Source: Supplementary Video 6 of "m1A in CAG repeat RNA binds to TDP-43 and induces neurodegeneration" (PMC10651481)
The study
The authors measure N1-methyladenosine (m1A) in CAG repeat RNA and test, in cells, animals and with purified components, how this modification relates to the behaviour of TDP-43.

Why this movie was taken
It is one of four fluorescence recovery after photobleaching (FRAP) movies (Videos 5–8) of droplets of purified recombinant TDP-43–eGFP in vitro; there are no cells. The four conditions are no RNA, or synthetic (CAG)7 RNA with 0, 1 or 3 m1A residues. The shared caption does not say which is which; by file order this is probably the RNA with 0 m1A, but that is unsure. Green is TDP-43–eGFP. Droplets form in buffer with dextran as crowding agent and are imaged by confocal microscopy. A circular region within a droplet is bleached with a 488-nm laser; part of the central droplet is the bleached area. Single panel; no clock or scale bar is visible in the frames supplied, and the frame interval is not stated.

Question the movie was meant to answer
Does the fluorescence of the bleached part of the droplet change after bleaching, and if so, how fast and how far?

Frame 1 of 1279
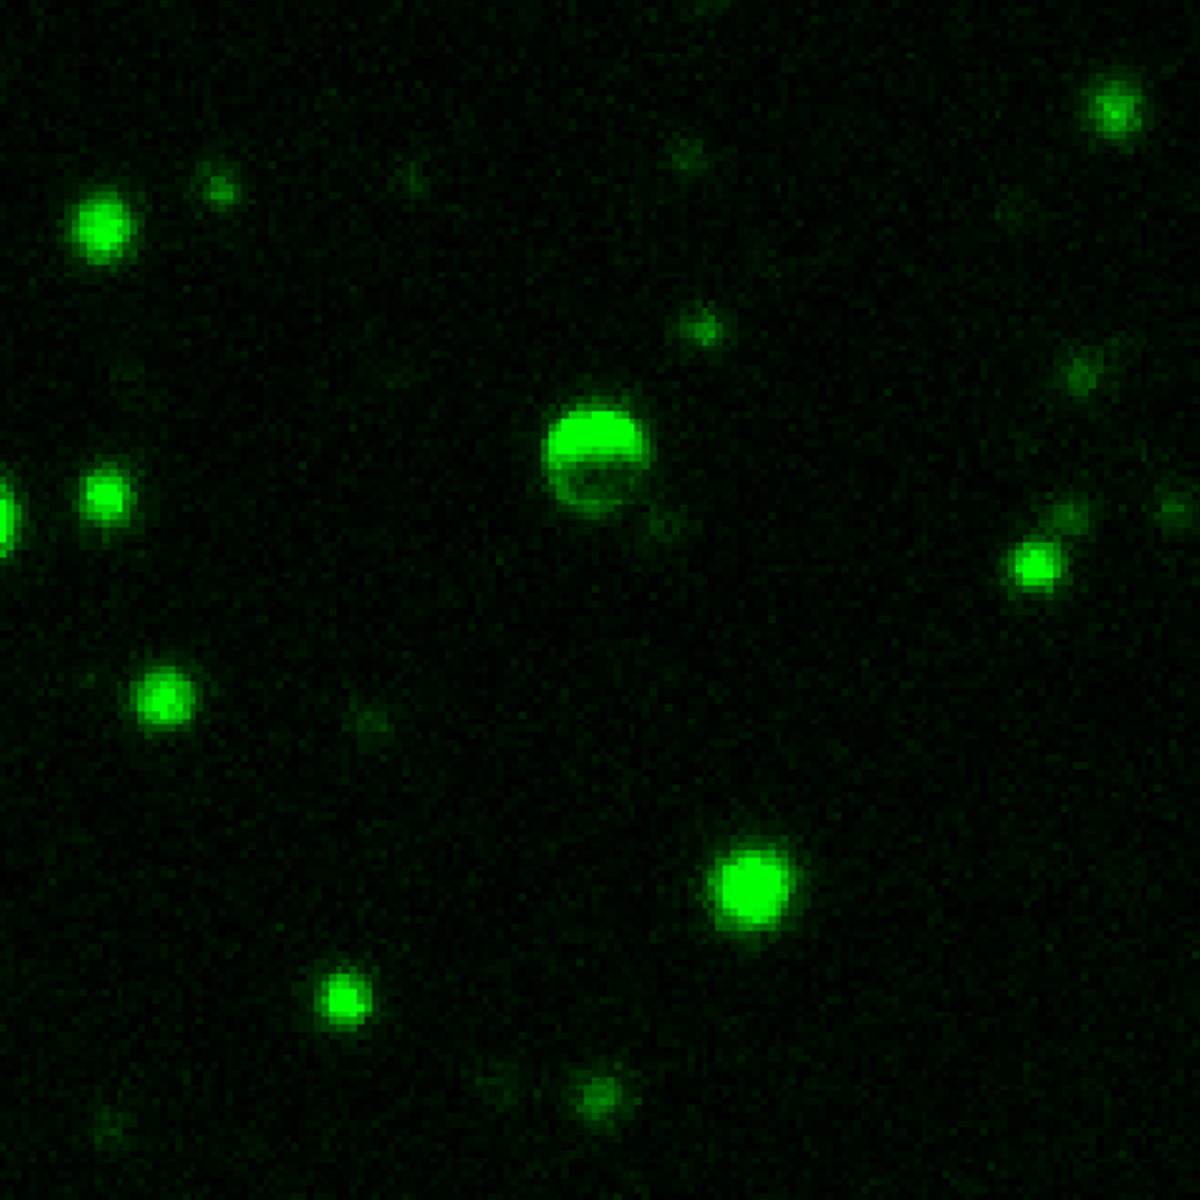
TDP-43–eGFP has condensed out of solution into round droplets, leaving a dilute phase so dim that most of the visible protein sits inside them. TDP-43 is an RNA-binding protein with two RNA-recognition motifs, a self-associating N-terminal domain and a disordered, low-complexity C-terminal domain. In other work, many weak contacts, largely through that C-terminal domain, hold such droplets together. Dextran crowding favours condensation here, and any CAG RNA present is unlabelled, so its effect can be read only through the protein.

The experiment probes whether TDP-43 molecules exchange places. Bleaching destroys eGFP fluorescence without necessarily removing the protein, so signal can return only if unbleached molecules move in, from the rest of the droplet or from solution. A liquid should remix; a gel or solid should keep its dark patch.

The central droplet has already been bleached: its lower part is dark while the upper part stays bright. The fairly sharp boundary shows that the two pools have not yet mixed appreciably. A dim rim around the dark zone probably holds protein outside the bleach circle, though early entry from solution is possible. The droplet remains round, and the neighbouring, unbleached droplets provide a reference for general fading.

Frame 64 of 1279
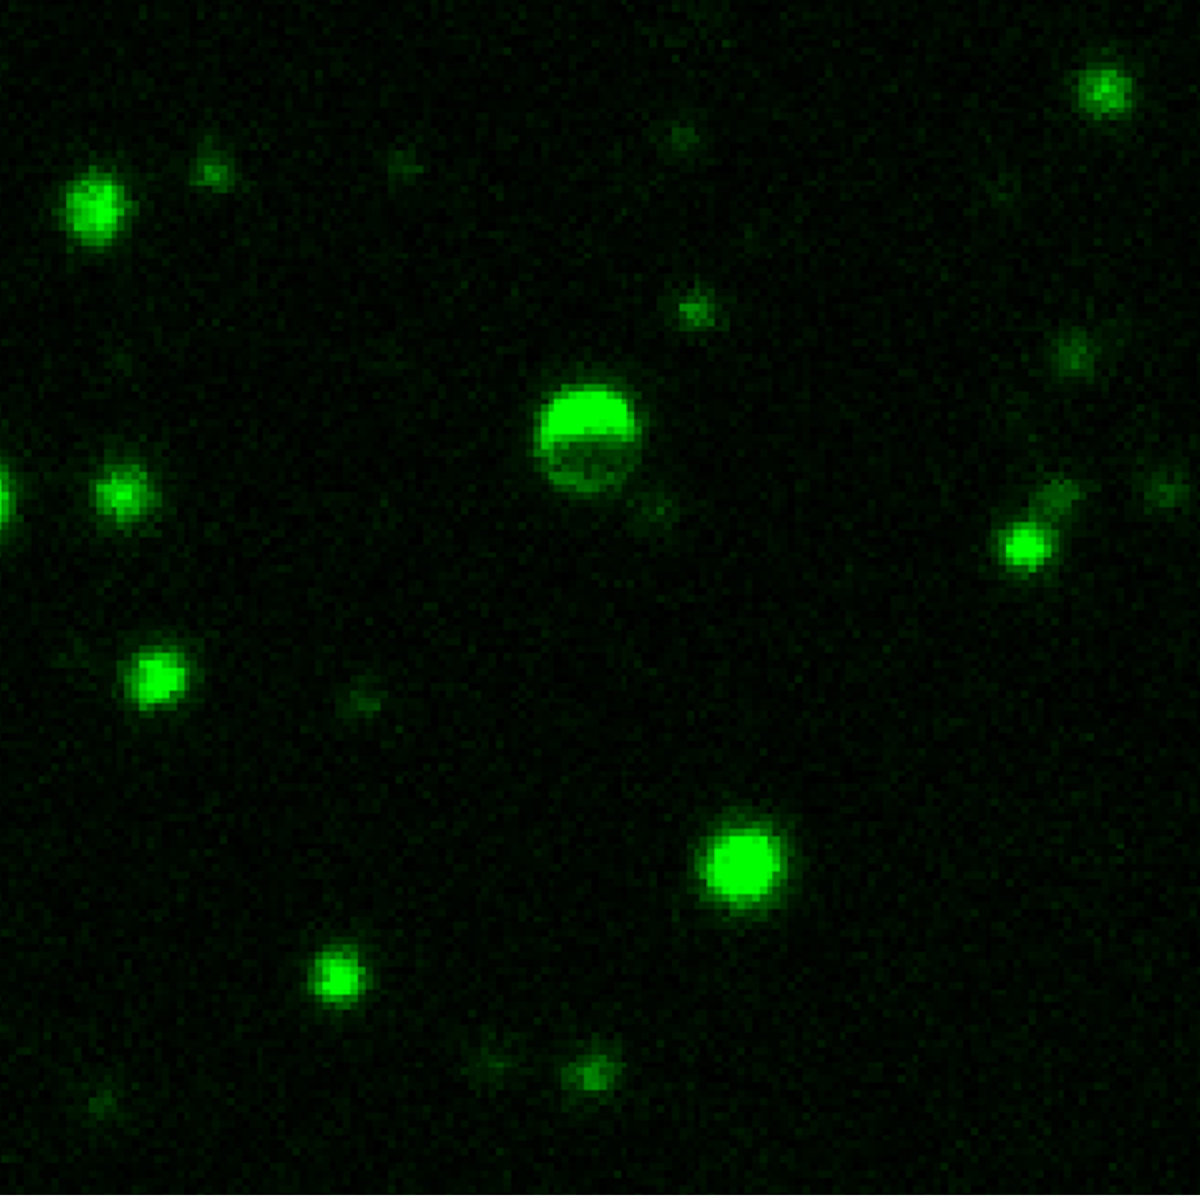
TDP-43 in the bleached part of the droplet has been replaced only slightly. The darkest core has filled in a little, so it contrasts less with its dim rim, which suggests a small inflow of unbleached protein. The border with the bright half is still abrupt. Free mixing would have blurred it into a gradient running across the droplet, so most molecules have probably stayed near where they started, held by contacts that rarely let go. With no frame interval, this cannot be turned into a diffusion rate, and the bright half is near display saturation, which could hide a modest loss of protein from it.

The faint filling does not reveal its source: it could come from the bright half, the rim or the dilute phase. The droplet keeps its round outline. Nearly all droplets shift together, which is stage or sample drift, but one small neighbour moves independently and dims, probably because it floats freely and is leaving focus.

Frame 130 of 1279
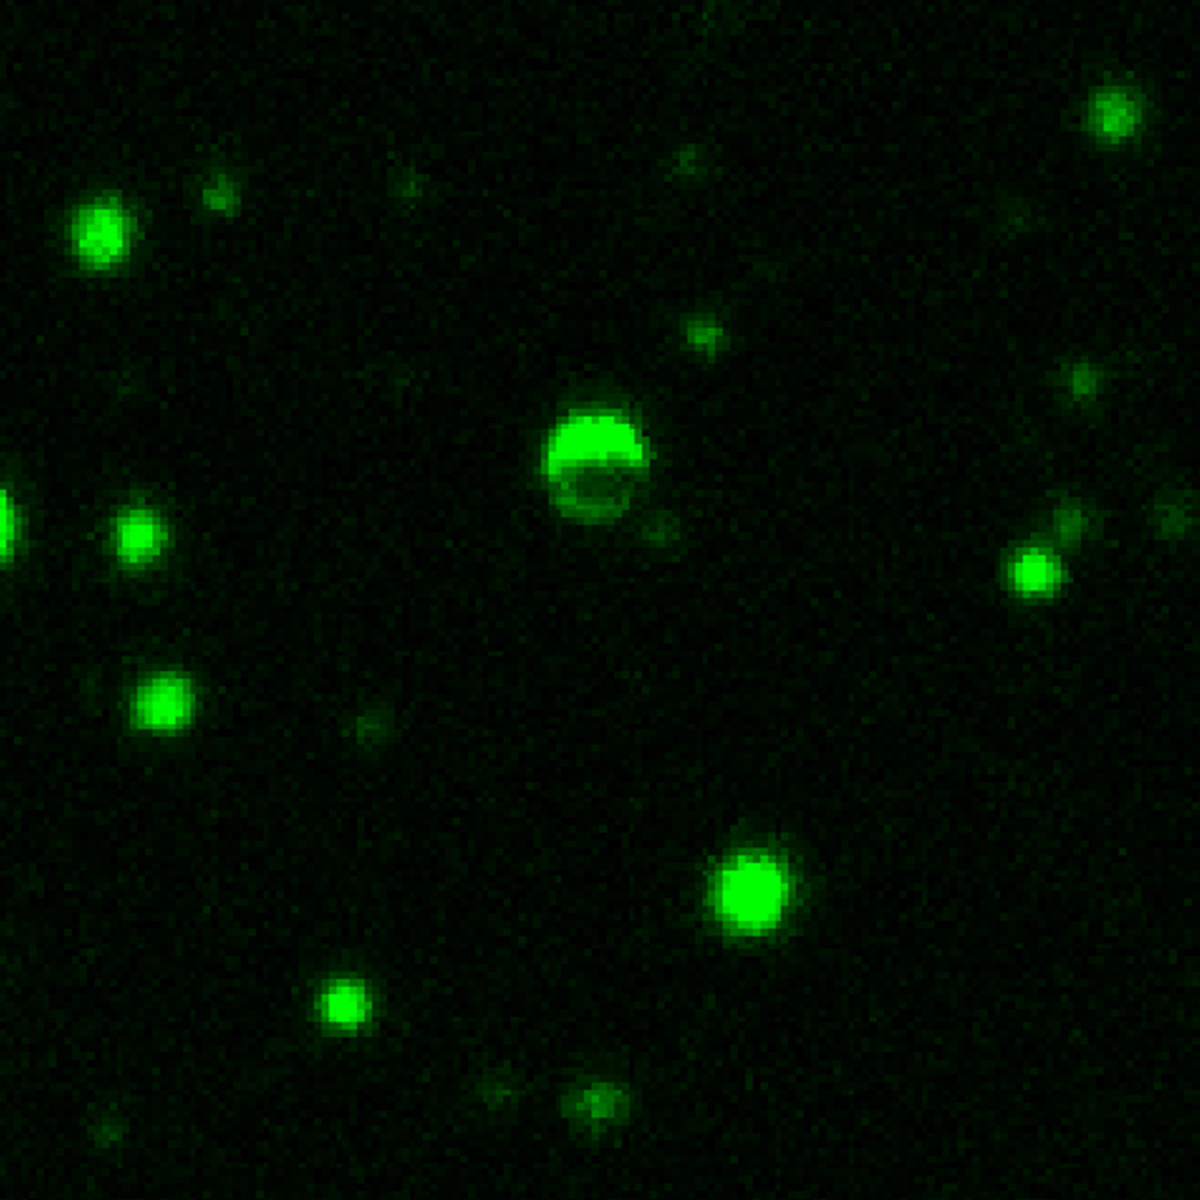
TDP-43 in the central droplet still hardly exchanges across the bleach boundary. The bleached core remains about as dark as before, right beside the bright pool, and the border between them has not widened into a gradient. The slight filling noted earlier has not clearly continued, so it was either a small mobile fraction that has already exchanged or little more than pixel noise.

The dim rim has not visibly spread inward, which fits protein left outside the bleach circle better than steady entry from solution, though slow entry is not excluded. The boundary also keeps its orientation, so the droplet has not rotated or stirred its contents. A long-lived network of protein contacts, perhaps including RNA, could explain this, but so could a viscous liquid watched too briefly.

One small neighbour moves further than the shared drift and brightens, probably by floating into focus rather than gaining protein. If it is the one that dimmed earlier, it was bobbing through focus rather than leaving.

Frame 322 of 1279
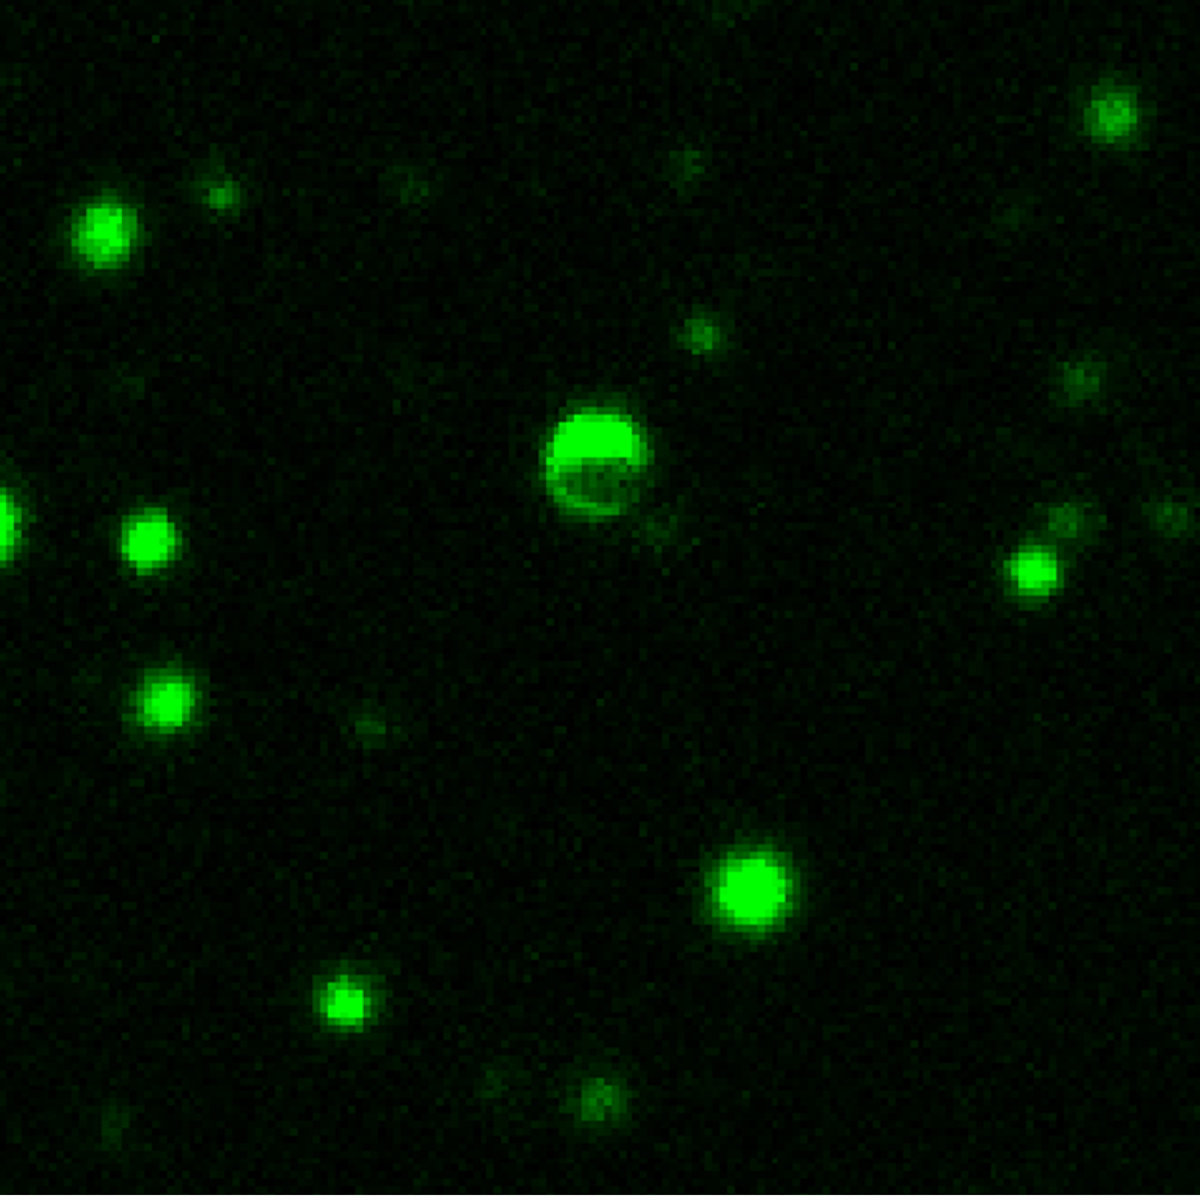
TDP-43 is still exchanging very slowly within the central droplet, but a small amount of protein now appears to be arriving across the bleached part. The bleached area is about a fifth brighter than before, and the two images in between rise in the same direction. The rim below the dark core gains most visibly because it was brighter to begin with, yet the core and the strip beside the bright half also gain a little. The largest unbleached droplet does not brighten, so a general rise in signal is unlikely to explain this. Focus drift could still contribute.

The gain weakens the earlier view that the rim is only protein left outside the bleach circle. Because core and rim rise together, the source stays open: the bright half, the dilute phase, or protein above and below the focal plane. The core remains dark and its border with the bright half abrupt, so most molecules are probably still held by long-lived contacts, or the interior is very viscous.

One neighbouring droplet wanders toward another and partly back without touching it. It is probably unattached and diffusing, so these frames offer no fusion test of fluidity.

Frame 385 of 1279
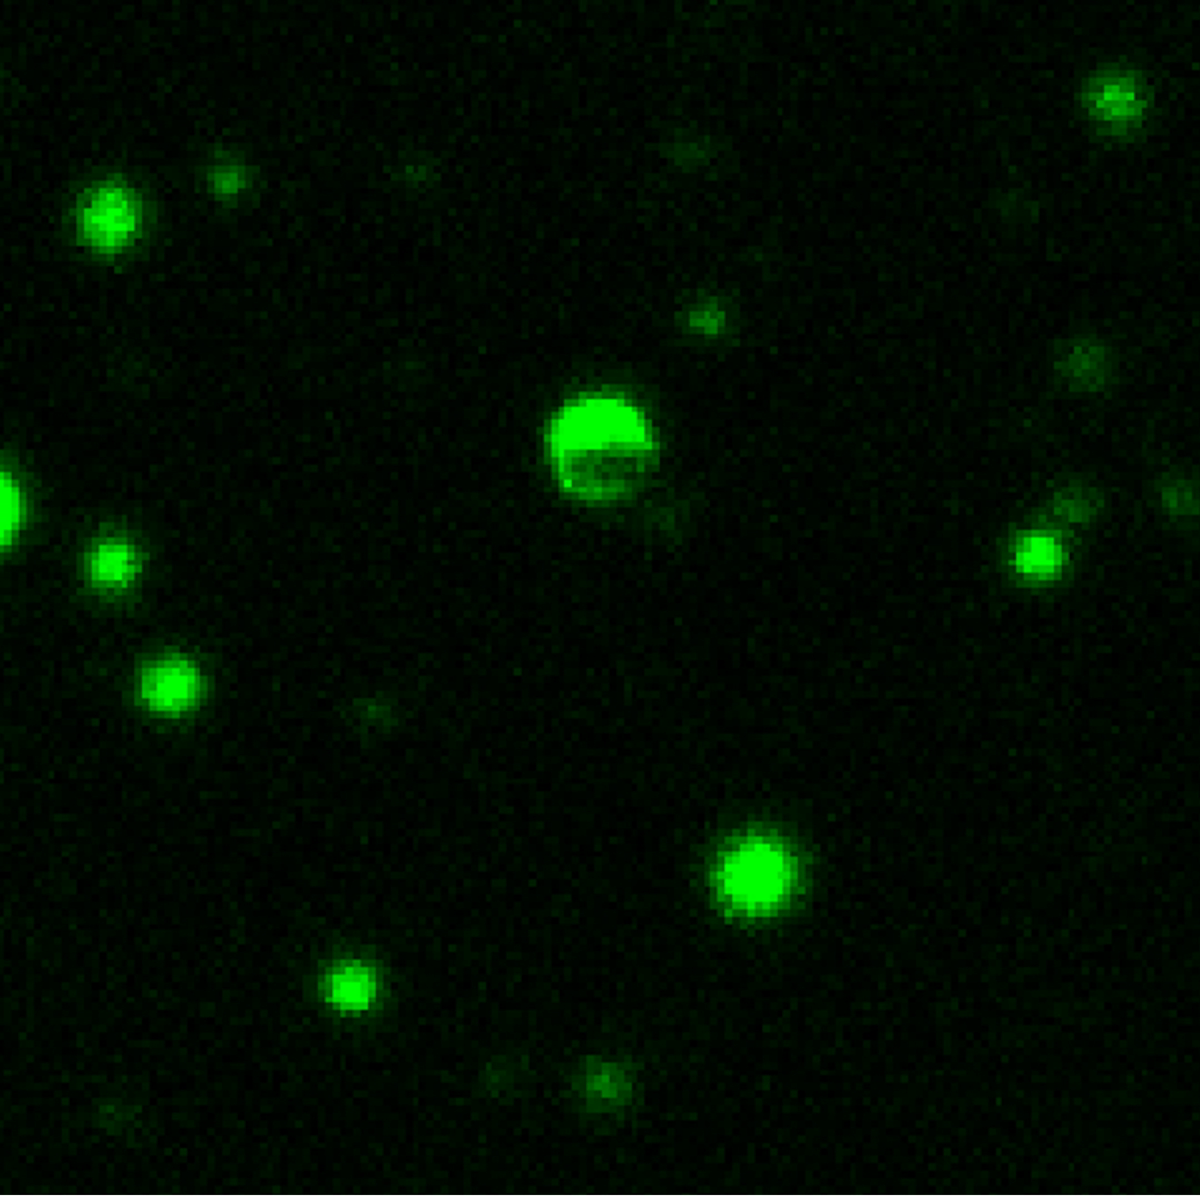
TDP-43 is probably still entering the bleached part of the droplet slowly, and in this interval the clearest gain lies along the border with the bright half and on the flank facing the wandering neighbour. The lower rim hardly changes. The bleached part brightens by roughly a tenth, but the unbleached reference droplets also brighten by a few per cent and their blurred edges broaden. A small focus shift therefore accounts for part of this step, though not obviously all of it.

If the remaining gain is real, some molecules are mobile while most of the droplet's protein is not mixing freely, since the border is still steep. Filling beside the bright half would fit molecules creeping across from it, but blur from the saturated half would look similar, so the route cannot be settled here.

The wandering neighbour now moves away from the central droplet, against the shared drift, and nears another droplet without touching it, as expected for a freely floating droplet.

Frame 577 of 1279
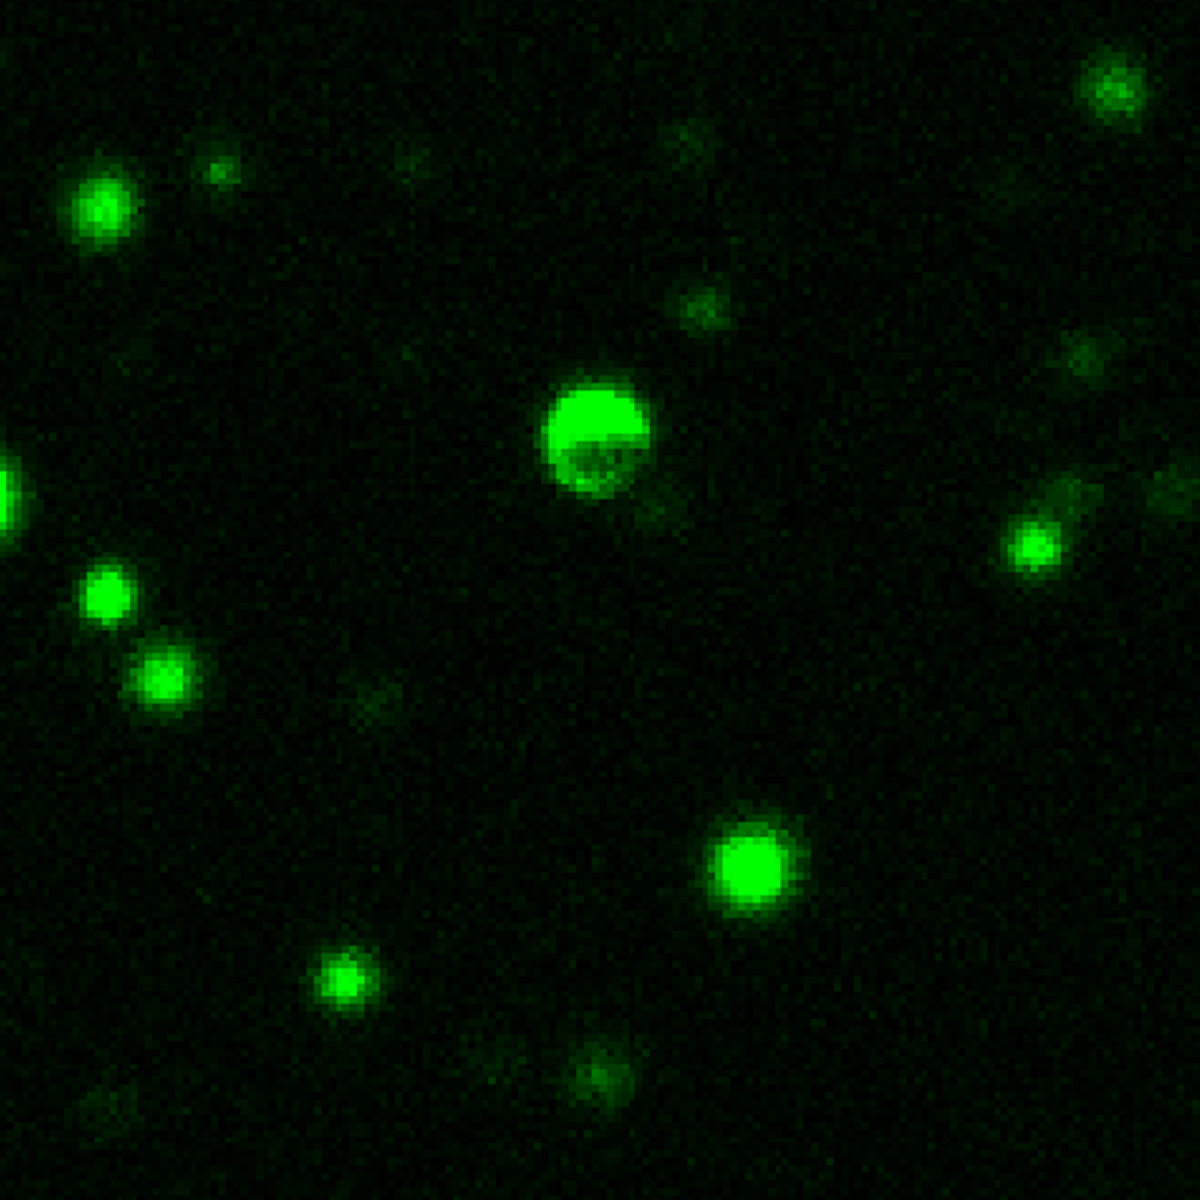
TDP-43 probably continues to replace bleached protein slowly in the central droplet, and it does so throughout the bleached part rather than only at its edge. Core, lower rim and the strip beside the bright half all brighten by roughly 15 to 20 per cent, so the area that looks dark shrinks. The flank facing the wandering neighbour stays much the brightest and now runs into the unbleached half, while the opposite flank lags. Several reference droplets hold steady or dim, so a general rise in signal does not explain this, although a small focus shift could still blur bright protein over the core.

The continued gain makes a purely static leftover rim less likely and suggests a slowly mobile fraction. Parallel filling of core and rim does not single out the bright half, the dilute phase or other focal planes as the source. The core stays distinctly dark, so much of the protein has still not remixed, as expected for long-lived contacts or a very viscous interior.

The wandering neighbour closes in on another droplet and brightens, probably by moving into focus. The two remain separate and round, so fusion is still untested.

